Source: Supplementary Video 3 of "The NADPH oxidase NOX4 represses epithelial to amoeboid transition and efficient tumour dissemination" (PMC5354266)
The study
The authors use human hepatocellular carcinoma cell lines with different amounts of the NADPH oxidase NOX4, an enzyme that produces reactive oxygen species. They silence it with shRNA or overexpress it, and test what it does in cell adhesion, migration and invasion.

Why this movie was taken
It is one of three matching time-lapse movies of PLC/PRF/5 cells seeded on top of a thick, pliable layer of collagen I/Matrigel. This one shows cells stably transfected with NOX4 shRNA #1 (printed label: PLC/PRF/5 shNOX4#1); the companions show the shRNA control (Video 1) and a second NOX4 shRNA, #2 (Video 2). Single panel, greyscale transmitted light (phase-contrast appearance), 10x objective; no fluorescent marker is mentioned. Individual cells in such movies were tracked by hand to measure speed, distance and directionality. Frame interval, total duration and scale are not given. The file has 299 frames, of which about 103 are distinct, so many are repeats.

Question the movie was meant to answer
How do PLC/PRF/5 cells with NOX4 silenced behave and move on a soft matrix, for comparison with control cells?

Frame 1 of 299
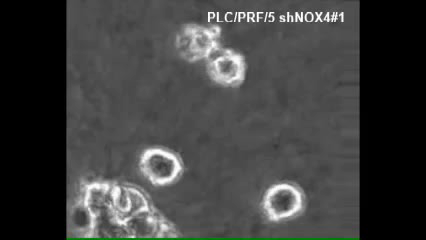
These are PLC/PRF/5 hepatocellular carcinoma cells, epithelial tumour cells that can hold together through cadherin junctions or move alone, resting on a soft collagen I/Matrigel bed. To crawl, a cell must grip collagen and laminin through integrins, push out an actin-driven front or a pressure-driven bleb, and contract its rear with actomyosin. A pliable gel resists pulling only weakly, so cells tend to spread less than on plastic, and the balance between matrix grip, cell-cell adhesion and contractility can decide whether they migrate. In other cells, NOX4 feeds into this machinery: inhibiting it disturbs actin organisation and migration in cultured hepatoma and neuroblastoma cells [PMC5449459], and in osteoblasts its oxidants accompany activation of focal adhesion kinase [PMC6121453], so the effect may differ by cell type. Here shRNA has lowered NOX4, and the test is whether the cells move differently from controls.

At the start, the isolated cells are barely spread: two single cells are nearly spherical, their strong phase halos showing that they stand tall on the gel, with no clear leading edge. Two more cells touch; one is lumpy and granular with a small protruding vesicle, perhaps blebbing or dying. Nearby, several cells form a compact island with tight shared borders, so cohesion is at least possible without full NOX4. One frame cannot tell whether the round cells are newly seeded, weakly attached or about to move.

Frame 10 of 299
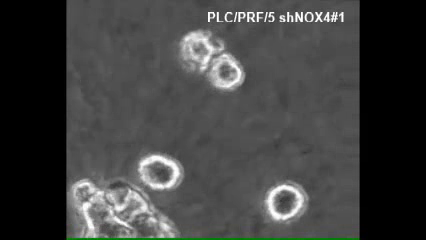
The island is the most active part of the culture: its cells remodel their shared borders and surface while the group stays together. At one corner, a blunt bulge grows over successive time points into a rounded lobe still joined to the rest, and the looped border inside has been replaced by a new arrangement. Such reshaping needs actomyosin tension and junctions that can yield without breaking, so silencing NOX4 has not frozen the cytoskeleton. The lobe could be a cell squeezed outward, one rounding up, or a large bleb.

The single cells remain round with no lasting front, suggesting weak traction on the gel. The one beside the island shifts a fraction of its diameter and flattens slightly, while the distant one barely moves; this is too little to call directed migration. In the touching pair, the lumpy cell's surface projections change from one time point to the next while contact persists. This favours active blebbing, though early apoptosis would also fit.

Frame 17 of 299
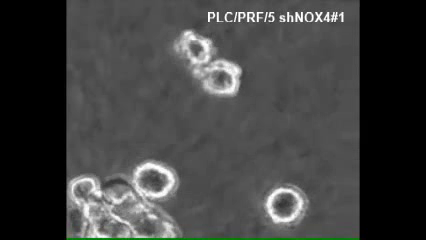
The single cell beside the island has closed the gap and now lies against the island's margin, though their halos overlap, so a true junction cannot be confirmed. It moves by only a fraction of its diameter, in small steps and still rounded, while the distant cell barely shifts, so drift of the whole field does not explain the approach. It may be crawling weakly, or the island may be pulling on the shared gel or extending its own edge. If the contact holds, cadherins could capture the cell.

The island's corner lobe becomes a smooth, bright-rimmed sphere on a narrower neck, which favours a cell rounding up at the edge over a short-lived bleb.

In the touching pair, the ragged cell spreads rough projections, then contracts into a compact body, while its smoother partner becomes lobed. They remain linked by a narrower granular contact. This reversible reshaping suggests active cortical contraction in both cells and makes apoptosis less likely, without excluding it.

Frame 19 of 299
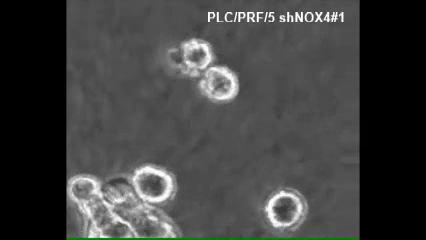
The touching pair pulls in its projections within one new time point. The smoother cell loses its corner lobes and becomes nearly round, keeping only a rough fringe toward its partner, while the ragged cell draws into a compact sphere. A thin, faint-rimmed lobe now sits on the ragged cell's outer side, with small granular vesicles near the contact. The lobe is probably a fresh bleb, where cortex has yielded to internal pressure, although shed fragments of a dying cell could look similar. Such fast cycling between lobed and round, with little net advance, points to contractility without a stable front.

The pair and both single cells shift slightly in the same direction while the island's internal borders stay put. This suggests passive displacement of weakly anchored cells, so not every small step should be read as crawling.

The island's corner lobe now opens through a broader neck into an elongated body, so my earlier reading of a cell rounding up looks less likely than a blunt protrusion of an edge cell.

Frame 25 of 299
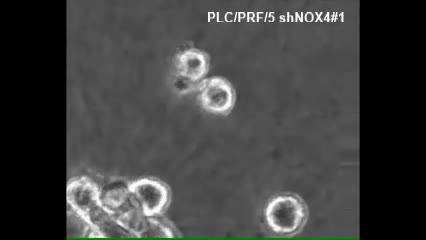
The single cell beside the island is now probably being joined to it: over the last step its bright rim is lost only on the side facing the island, leaving a crescent with a flattened, grey contact. Halo loss at that face fits cell-cell adhesion spreading and pulling the rounded surface down, although overlap with the island's edge could contribute. The cell also moves toward the island more than the distant cell drifts, so local traction or adhesion is likely. Within the island, borders rearrange again, and the corner lobe broadens, turns granular and gains a faint outer fringe, as expected if an edge cell is spreading.

In the touching pair, the ragged cell's lobe disappears from its outer side, another forms at its far end and largely shrinks, then one appears near the partner. The partner bulges and rounds up again. Such relocating protrusions favour repeated blebbing over shed fragments. The pair shifts together without a stable front, so crawling remains unproven.

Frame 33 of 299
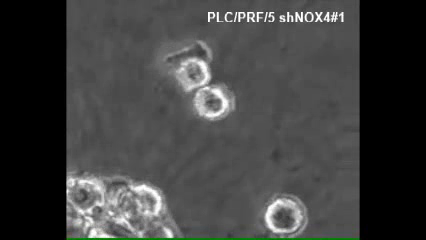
The cell beside the island is now being absorbed into it. Over two new time points it loses height, its bright crescent dims and shrinks, and the island's outer margin runs past it as one smooth curve. This strengthens the case for true cell-cell adhesion, with cadherins probably widening the contact while actomyosin along the outer edge rounds off the group. Cells with reduced NOX4 can therefore still recruit a neighbour and compact, though whether they do so more readily than controls needs the companion movie.

In the touching pair, the ragged cell loses the lobe near its partner, breaks into small surface blebs, then puts out a broad, thin, dark fan on the side facing away. Its width and flatness suggest an actin-driven lamella gripping the gel, although a large flattened bleb is possible. Both cell bodies shift away from the fan, so it is not yet pulling them forward. The distant cell stays round and nearly still.

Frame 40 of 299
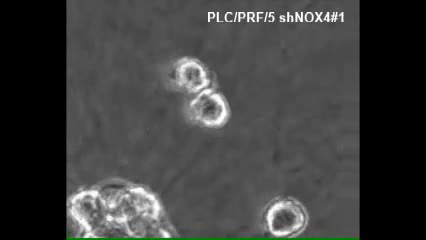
The island is compacting: its far flank, which ran out of view, draws inward until its edge is exposed, mostly in one time step, while marks in the gel stay put. Actomyosin tension along the group's outer edge, transmitted through cadherin junctions, would produce this, although gel recoil after local release is possible. The flank cell rounds into a tall, bright-edged body and the recruited cell's crescent breaks into granular texture as it blends with its neighbours. Between them, a thin, smooth arc bows outward, probably a flat lamella or a shared contractile margin.

In the touching pair, the ragged cell's fan collapses within one time step, so it was probably not the gripping lamella I proposed; a weakly anchored sheet or large bleb fits better. Small looped projections replace it, then vanish. The partners separate slightly and then press together again along a flattened contact, so adhesion outlasts these cycles. The distant cell barely moves.

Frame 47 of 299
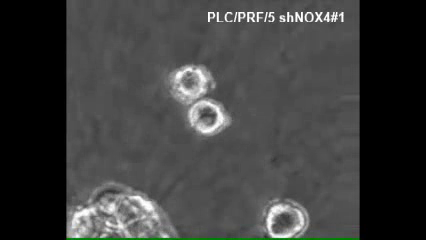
The island keeps reshaping at its margin, and the tall flank cell is losing its separate form: its bright outline breaks into granular texture and its upper edge draws back well beyond the small shift of the gel marks. It is probably flattening into its neighbours, so the rounding I noted last time was transient, although the cell could also be sliding partly out of view. The thin arc stays roughly in register with the gel while the bodies behind it recede, leaving a wider dark zone beneath. That fits a gripping lamella or shared margin held in place as the cell bodies contract, but a large bleb could look similar.

In the touching pair, the cell nearer the island withdraws its granular skirt, rounds up and then puts out a small point on the opposite side. Its partner knobs over, then settles into a rough fringe. Their contact narrows but holds. With protrusions switching sides, neither cell shows stable front-rear polarity, and their slight approach to the island may be partly drift. The distant cell stays round.

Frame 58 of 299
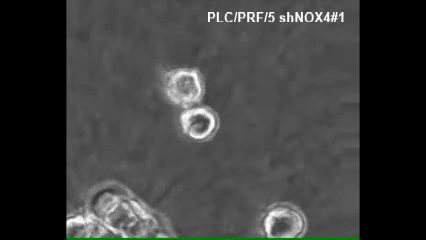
The island is now shifting cell mass forward into its own margin. A rounded body moves into the dark zone beneath the thin arc and fills much of it, while the arc holds or edges slightly outward against the field's small drift. Its persistence makes a bleb less likely and favours a gripping sheet or shared contractile margin, with actomyosin pulling or squeezing the body in behind it. Beside this, the flank cell draws back further and a clear cleft now marks it off, so it is probably sliding away rather than flattening into its neighbours as I suggested.

In the touching pair, the cell nearer the island raises a bright lobe beside its partner, withdraws it, swells at both opposite ends, then becomes round again. This repeated cycling fits pressure-driven blebbing. Its partner keeps a shifting granular skirt, now mostly facing away from the distant round cell. The pair moves toward the island somewhat more than the distant cell drifts, so weak traction is possible, but no stable front forms.

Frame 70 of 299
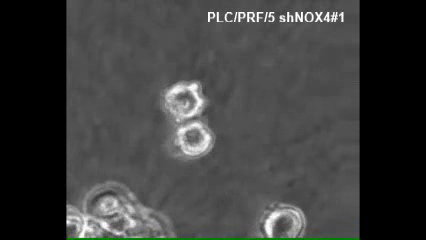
The touching pair is now moving as a unit: both cells travel about two fifths of a cell diameter toward the side of the field that holds the island. The gel marks shift the same way by a third to nearly half of that, while the visible edge of the distant cell holds its place. This makes real traction more likely than drift alone. The advance is spread over several steps. It begins as the rear cell withdraws its granular skirt and presses against its partner along a broad, flattened face, and it continues after both have rounded up. Release of rear grip and actomyosin contraction probably let the cells move forward, though adhesive pulling between them may help. The contact narrows during the rounding. Small lobes still come and go, but the leading cell now has a thin fringe facing the island, possibly a weak front.

The island's arc persists, and its once straight flank now bulges into a rounded lobe beyond a notch. The outer flank cell returns as a rounded, rimmed body, so its retreat was probably not a lasting departure, as I had suggested.

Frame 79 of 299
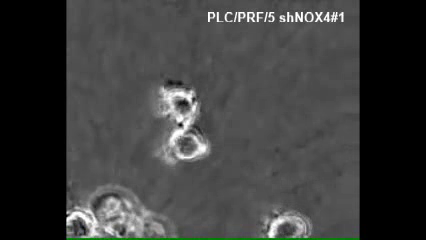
The touching pair is still cycling through shape changes, but its protrusions now favour the side facing the island. The leading cell's thin fringe, which I suggested might be a weak front, disappears as the rear cell elongates and presses a broad face against its partner, so it was not a lasting one. The rear cell then shortens and puts out small granular lobes on that same side, and finally the leading cell spreads a larger, rough fringe there while its opposite side draws to a point. Transient actin-driven sheets or blebs, followed by cortical contraction, would fit.

The leading cell ends about a quarter of a diameter nearer the island's side, the rear cell about half as much. Much of this is shared drift, because the gel marks, the distant cell and, slightly, the island's arc all shift with them. Only the pair's sideways approach toward the island stands out from the gel, so weak traction remains possible, mainly in the leading cell.

The contact appears to narrow to a strand, but abrupt image distortion around the cells makes its detail, and any new sign of death, unreliable. On the island, the arc persists and the outer flank cell rounds up further.

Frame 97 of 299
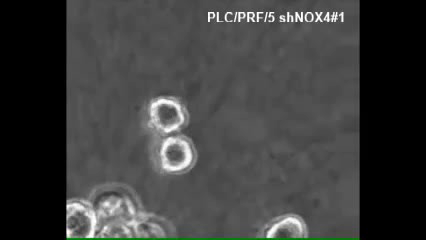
The touching pair has drawn in nearly all its protrusions, and both cells are now compact, tall spheres with smooth, bright rims. The leading cell's island-facing fringe fades to a faint border, so it was another transient protrusion. The rear cell then reaches toward its partner with granular lobes and the partner raises a short lobe in return. Both are withdrawn, leaving only a narrow dark gap. Cortical actomyosin tension has probably overcome adhesion across most of the contact, although halos could hide a thin link.

Even so, both bodies end nearly half a cell diameter closer to the island's side, with a clear part of the shift in the last step, while the island's arc barely moves. This supports weak traction, with contraction following brief protrusion. The intact rims, now free of the earlier image distortion, argue against death.

The island keeps its arc as the bodies beneath rearrange and its flank cell bulges further into view.

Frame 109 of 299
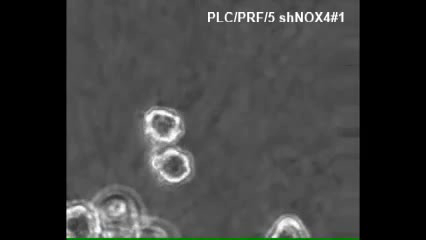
The touching pair keeps shifting toward the island's side, by about a third of a cell diameter, but roughly half of this is not its own: gel marks across the whole field, including those near the distant cell, move the same way by about half that distance, while the island's arc stays nearly fixed. What remains is slow, steady movement without a persistent front, with both bodies round. A gel moving this broadly could be creeping or drifting under the cells, or being pulled by the island or by cells out of view; the pair alone is unlikely to drag all of it.

The leading cell puts out a thin, rounded lobe toward the island, probably a bleb. It then loses the lobe as its body draws into a short point on that side, and finally rounds up with a granular knob on its flank. Granular material again bridges the two cells, so the near-separation I described was temporary.

Under the island's persistent arc, the enclosed body condenses into a smaller, rounder mass. The distant cell, long rounded, becomes peaked in the last step, suggesting cortical contraction or pulling from its hidden side.

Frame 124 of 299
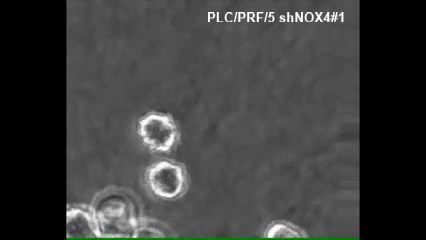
The touching pair is pulling apart because the leading cell advances faster: it moves nearly half a cell diameter toward the island's side, while the rear cell covers about half that distance. The granular bridge thins and a clear dark gap opens, although a fine link could be hidden by the halos. Unequal traction with weakening cell-cell adhesion is the likely cause. Part of the shared movement is gel displacement, since gel marks shift the same way, but that would not by itself open the gap.

The leading cell loses its flank knob, briefly extends a soft lobe toward the island, then swells on its partner-facing and outer sides before rounding up. The rear cell spreads a granular fringe with small corners, then contracts to a scalloped rim. Neither cell keeps a front.

The distant cell joins in this cycling. Its peak first grows into a taller, rounded lobe on a broad base, rising against the gel's drift, then collapses to a low cap. A large bleb or a protrusion drawn back by cortical contraction would fit, so this cell is contractile too, although it has not travelled on its own. The body under the island's arc broadens again, so its condensation was reversible.

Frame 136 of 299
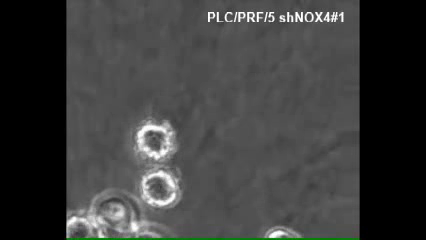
The separation of the touching pair has stalled rather than run to completion: both cells shift toward the island by roughly a quarter of a diameter, with their spacing nearly unchanged. Most of this is carried movement, since gel marks across the field and the distant cell shift the same way by a similar amount. Relative to the gel, the leading cell still gains a little toward the island and the rear cell almost nothing. A faint streak now trails from the rear cell, possibly a retraction fibre or tensed collagen, which would fit a cell that grips but makes little headway.

The rear cell smooths its scalloped rim, indents on the partner-facing side, then breaks into many small granular blebs. Grey material returns to the gap, so contact may be re-forming. The leading cell becomes angular, then rounds up, without keeping a front.

Beneath the island's arc, the body condenses again into a small core inside a dark ring, repeating its earlier reversible contraction. The distant cell slips further from view with the gel.

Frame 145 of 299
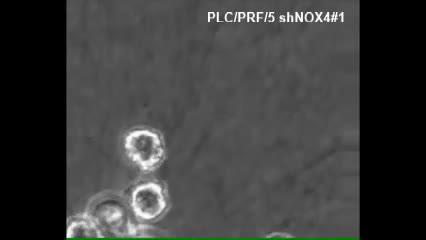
The leading cell of the pair has reached the island's edge, where its outer rim now meets the persistent arc; overlapping halos mean a junction cannot be confirmed. Both round cells shift toward the island by roughly a third to half a diameter, but nearby gel marks follow for about half that distance and the arc slides slightly away. Much of the movement is therefore probably gel displacement, with weak traction adding the rest, mostly in the leading cell.

The pair's protrusions first point at each other. The rear cell's blebs gather into a granular knob facing its partner and are withdrawn; the leading cell then raises a short point in return and rounds up, while the rear cell tapers toward it. The gap widens slightly, with grey material still across it, so contact may persist as a thin link. The rear cell's trailing streak fades, which fits a released retraction fibre.

Under the arc, the body broadens again and its dark ring shrinks to a crescent.

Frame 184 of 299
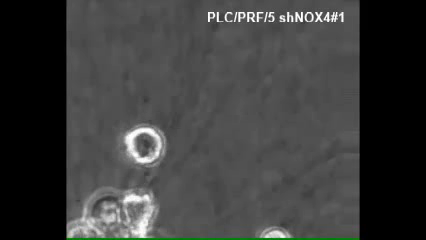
The leading cell now appears to be trading its partner for the island, spreading against the island over the last four time points after a long rounded phase. At first the pair draws together: each cell raises a short point toward the other, and the gap narrows to a thin grey contact. They then round up and the contact fades. Next the leading cell flattens first at its base beside the island, loses its tall bright rim on that side, turns granular and settles into a wedge with a straight border against the body under the arc. This stepwise spreading, held for several time points, supports real cell-cell adhesion and resembles the earlier recruitment, although temporary flattening or reshaping by contraction remains possible.

The gap to the partner widens to nearly a cell diameter. The rear cell stays round and shifts little, roughly with the gel marks and arc, so the leading cell's departure opens most of the gap. Cadherin contacts with the island probably outcompete a narrow link to one rounded cell. The distant cell re-emerges into view.

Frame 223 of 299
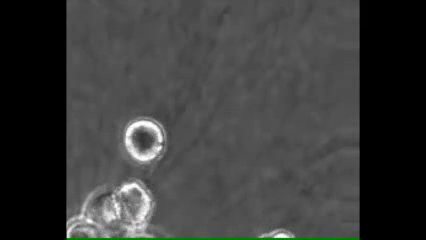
The leading cell has stayed with the island through every step since it arrived, so its attachment now looks like lasting adhesion rather than the transient flattening I left open. Its border with the body under the arc persists while the rest of its surface keeps changing: it rounds on its outer side, turns ragged with small projections, then flattens until its top edge runs almost continuously with the arc. In the last step it rises again into a peaked dome, bordered by a beaded, granular contact. Cadherin junctions probably hold while cortical actomyosin contracts and relaxes, so joining has not meant stable spreading.

The rear cell raises a short point toward its lost partner, withdraws it into a scalloped rim, then becomes a smooth sphere. It moves little beyond the gel's shift, so the late narrowing of the gap comes mostly from the leading cell's bulge. Faint streaks in the gel between them could be aligned collagen, suggesting mechanical coupling, but no renewed contact is visible.

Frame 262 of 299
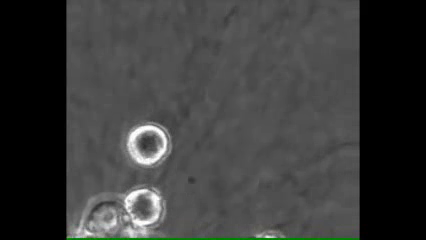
The leading cell is loosening its hold on the island without leaving it. It draws its peaked dome into a ragged, nearly round body, spreads back along a beaded contact, then rounds up again, until a bright rim almost encircles it and only a narrow granular contact faces the body under the arc. Cortical actomyosin tension is probably peeling back a contact that cadherins still hold at points. The bond has lasted, but it is more reversible than "lasting adhesion" suggested.

Under the arc, the body contracts into a compact, ringed mass while a wider grey sheet remains outside it, as expected if a thin lamella stays spread as the body pulls in.

The former partner becomes slightly oval and then round, moving with the gel marks; the gap narrows briefly as the leading cell rises and then returns, so there is no sign of reunion. The distant cell slips almost wholly out of view, and its cap then re-emerges about a quarter diameter closer to the island's side, with no gel shift to match. That could be slow crawling, although with the body hidden, simple reshaping could look the same.

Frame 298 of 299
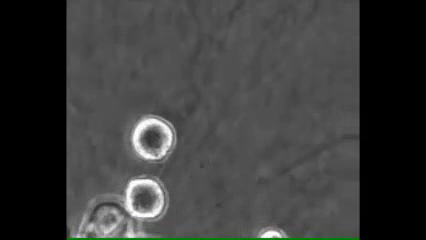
The leading cell is contracting its island contact to a small area. Its granular, beaded border with the body under the arc disappears early, and it ends as a smooth, slightly squared body, bright-rimmed on every side and just touching the arc. It moves away from the arc by about a quarter of a diameter, less than half of which matches the gel's shift. Cortical tension is probably overcoming cadherin adhesion, though halos could hide a remaining junction.

Most of this retreat comes while a dark streak extends from a small nub on its partner-facing side. The streak thins and thickens over six successive time points, then is gone. It could be a thin protrusion gripping the gel or a tensed collagen bundle; either would suggest transient traction helping to pull the cell off the island. The former partner stays round and mostly follows the gel, without renewed contact.

Beneath the persistent arc, the body broadens and condenses again. The distant cell comes further into view and shows no further sideways advance, so the slow crawling I suggested did not continue. These NOX4-silenced cells remain contractile but build no lasting front here; any difference from control needs the companion movie.

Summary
These hepatocellular carcinoma cells move and regroup on the soft gel through cycles of surface protrusion and contraction, with cell-cell adhesion that can form and loosen. No clock is given, so times are frame numbers. The island recruits a single cell by frame 33, then compacts and keeps reshaping. A thin arc over a dark crescent is visible on its margin from about frame 10. It widens from about frame 47, while the body beneath repeatedly broadens and condenses.

The touching pair travels toward the island until about frame 145. Its leading cell shifts by nearly four diameters between frames 1 and 136, but the gel and the distant cell move the same way by about one diameter, so roughly two to three diameters are its own; the rear cell's own share is about two. Sheets, blebs and granular skirts come and go without lasting polarity. Between frames 145 and 184, the leading cell leaves its partner and flattens against the island; by 298 it has rounded up and barely touches it. Its former partner makes almost no net progress after frame 136. Weak integrin grip, cadherin contacts and actomyosin tension probably explain this, but none was labelled.

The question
This movie answers partly. It shows that these cells can remain rounded, protrude, contract, join neighbours and move on a soft matrix. Frames 1, 33, 79 and 136 show the pair's advance; frame 33 shows recruitment, and frames 184 and 298 show attachment and its later loosening. Movement is uneven: the pair crawls beyond the gel, while the distant cell is mostly carried with it. Frames 136 and 298 show that the rear cell has stalled.

In the control companion, two single cells have smooth early outlines with little blebbing and move less than a third of a diameter beyond their gel by about frame 136. The single cell in the second knockdown companion blebs early, as here, but also stays close to its moving gel until then. Early blebbing is thus shared by both knockdown movies, whereas the pair's travel is not. With so few cells, and contact with a partner here, this cannot show whether NOX4 loss changes speed, directionality or adhesion. That needs drift-corrected tracks from many control and both knockdown cultures, plus the frame interval and scale.

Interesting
1. The pair approaches the island while still apart from it (frames 1 to 136). Tension in shared collagen could guide the cells, as could soluble signals or chance. Gel marks move too, by more than one diameter in places, so carriage is part of it. Embedded beads and collagen imaging, with myosin inhibition or laser cuts between the groups, would test coupling.

2. A rounded body cycles inside the island's persistent arc (frames 79, 136 and 298). A thin sheet around a contracting cell is likeliest; a cell engulfing its neighbour (entosis) or a fluid-filled space is possible. I have low confidence in either alternative. Three-dimensional membrane, actin and nuclear imaging would separate them.

3. The former pair cells end smooth and round, with fewer blebs than earlier (frames 79 and 298). The rear cell's outline becomes about three times more regular between the first and last fifths of the movie, and its bright rim widens by about half. I am confident in this change, not its meaning: it could reflect settling after seeding, weaker matrix grip, growth, mitotic preparation, focus or imaging stress. Bright rims also widen somewhat in both companions, so widening need not depend on NOX4. Adhesion and DNA reporters, longer recording and reduced-light controls would help.

